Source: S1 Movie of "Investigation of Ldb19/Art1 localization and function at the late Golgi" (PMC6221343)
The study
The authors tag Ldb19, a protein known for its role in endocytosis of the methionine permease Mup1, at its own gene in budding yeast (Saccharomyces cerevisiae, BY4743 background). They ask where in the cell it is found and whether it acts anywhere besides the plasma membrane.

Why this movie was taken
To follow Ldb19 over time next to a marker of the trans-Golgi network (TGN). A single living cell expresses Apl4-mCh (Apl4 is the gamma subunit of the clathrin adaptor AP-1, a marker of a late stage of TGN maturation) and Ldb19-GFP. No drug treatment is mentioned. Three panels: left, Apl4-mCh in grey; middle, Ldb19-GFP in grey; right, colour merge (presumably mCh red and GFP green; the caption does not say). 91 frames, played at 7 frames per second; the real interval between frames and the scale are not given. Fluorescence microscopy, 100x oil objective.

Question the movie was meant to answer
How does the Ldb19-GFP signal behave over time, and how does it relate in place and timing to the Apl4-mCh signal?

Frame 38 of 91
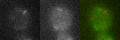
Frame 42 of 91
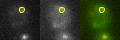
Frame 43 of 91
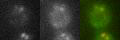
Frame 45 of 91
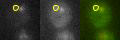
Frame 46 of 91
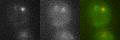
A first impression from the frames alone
Ldb19 marks TGN elements before AP-1 builds up on them. Seen: three elements show a distinct Ldb19 spot while Apl4 is faint or diffuse, and Apl4 then concentrates at the same place (polar element about 38-46, neighbour 46-54, opposite flank 63-80). In frame 49 the two neighbours differ strongly in Apl4 relative to Ldb19. Inference: Ldb19 is recruited at a defined step before or early in the AP-1 stage, so its TGN signal follows maturation and is not random sticking or bleed-through. Established: AP-1 joins yeast cisternae late. On the last element the two peaks are only about a frame apart, and marks hide some of the rises.

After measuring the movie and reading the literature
Arrestin Ldb19 reaches the Golgi before AP-1
In one living yeast cell, the arrestin Ldb19 led the clathrin adaptor AP-1 on all seven late-Golgi pulses tracked (on average by about 3 seconds, clearly on five), although the paper described the two as arriving at about the same time.

Ldb19 is an arrestin-related protein best known from endocytosis; AP-1 is the last clathrin adaptor to join the yeast TGN. What cannot be tested comes first: the movie has one plotted plane, no earlier TGN marker and no swapped tags, so only the order of signals is seen.

That order is there. On the polar element Ldb19 is distinct in frames 39-41 while Apl4 is barely above background; Apl4 then rises about four-fold by frame 46 while Ldb19 changes little. Half-rise lag is 4.6 frames (90% 3.1-5.7). The neighbour and opposite flank give 3.3 and 3.6, the former not excluding zero. I tracked four further pulses. All 7 of 7 lead, mean 1.3 +/- 0.24 frames or about 2.6 s; 5 of 7 are significant. These are six structures in one cell. The sign survives 12 analysis settings, though two pulses shrink to almost nothing. A track-free test agrees, with clean zero-lag and positive controls.

Against: only 2 of 7 half-rise lags exclude zero; one of four lower-cell pulses is reversed; one of nine time blocks is negative; and positions without a bright spot show a small asymmetry of the same sign.

Weak mCherry, bleed-through, bleaching and sequential exposure each fail on size or on the disappearance phase. The serious rival is focus: the cell outline shrinks and blurs, and an axial colour offset could make green lead. In simulation this gives seven of seven positive in up to 17% of runs but a mean lag as large as observed in at most 1.7%, under assumed drift and depth. It is less likely, not excluded.

So 'before or early in the AP-1 stage' is supported for this cell; 'a defined step' and any mechanism are untested. The paper states that the two appear and disappear at approximately the same time, measures no lag and leaves earlier recruitment open. Its kymograph matches the upper-left element here, where the lag is modest. Fig 4 shows that Ldb19 puncta persist without AP-1 and are lost with Brefeldin A, compatible with earlier arrival.

The nearest opened work shows Gga2 and AP-1 arriving in sequence. What remains new is Ldb19's lead over AP-1: a member of a known order, and a useful correction if 3D imaging with swapped tags repeats it.

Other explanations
1. Axial colour offset plus movement through focus (about 20%). For: the main cell's apparent GFP width falls 21.6 to 17.2 px and edges blur. Against: simulating seven pulses with common drift, random z motion and 0.1-0.3 um offset gives a mean lag of 0.11-0.45 frames and reaches the observed 1.3 in at most 1.7% of runs; but all seven positive occurs in 2-17% of runs, so the sign count alone does not exclude it. Drift speed and spot depth are assumed values. A larger offset or faster motion would fit better; z-stacks needed.
2. Weak mCherry detection (under 5%). Would make red vanish sooner; it does not clearly do so in any pulse.
3. Colours taken in sequence (under 5%). Gives less than one frame; half-rise lags reach 3-4.6 frames and the asymmetry spans 6.
4. GFP bleaching (under 5%). Panel mean falls 72 to 61 over 91 frames, mostly early.
5. Bleed-through (under 3%). In frame 49 neighbours have opposite balance (polar R 51, G 31; neighbour R 13, G 34).
6. Different structures meeting (about 10%, polar element only): an older Apl4 element lies at (24,12) in frames 36-38. Against: polar colours lie within 1.1 px from frame 37.

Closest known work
Nearest opened: PMC6703704 (passages): Gga2 and AP-1 assemble sequentially at the yeast TGN, in the rise and decay of clathrin. Same: an ordered arrival ending with AP-1. New here: Ldb19 ahead of AP-1, in one cell.

PMC6221343 (source, passages and Figs 1-4 opened): same movie; reports near-simultaneous arrival.

PMC10402032 (passages): Arf probes peak about 7-10 s before Sec7; Age2 timed against Sec7. Same method, other proteins.

PMC7338053 and PMC4244573 (search openings only, not opened): GGA timing; arrestin Rod1 at the TGN.

Ten searches of open PubMed Central titles and abstracts found no timing of Ldb19 against AP-1.

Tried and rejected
- Misregistration: best alignment at zero shift.
- Saturation: no pixel at or above 250; ring frames 11, 16, 17, 26, 42, 45, 67 masked.
- Reader's selection: four more pulses tracked, same sign, mostly smaller.
- Analysis bias: zero-lag control zero.
- Filter and radius choice: sign unchanged in 12 settings.
- Failed controls, reported as such: the rotated-path control returned undefined values and is not used; its replacement, positions without a bright spot, was not clean (small positive asymmetry).
- Half-fall not measurable for the neighbour's first pulse and right 9-22; right 20-38 half-rise unreliable (another bright element at its start).

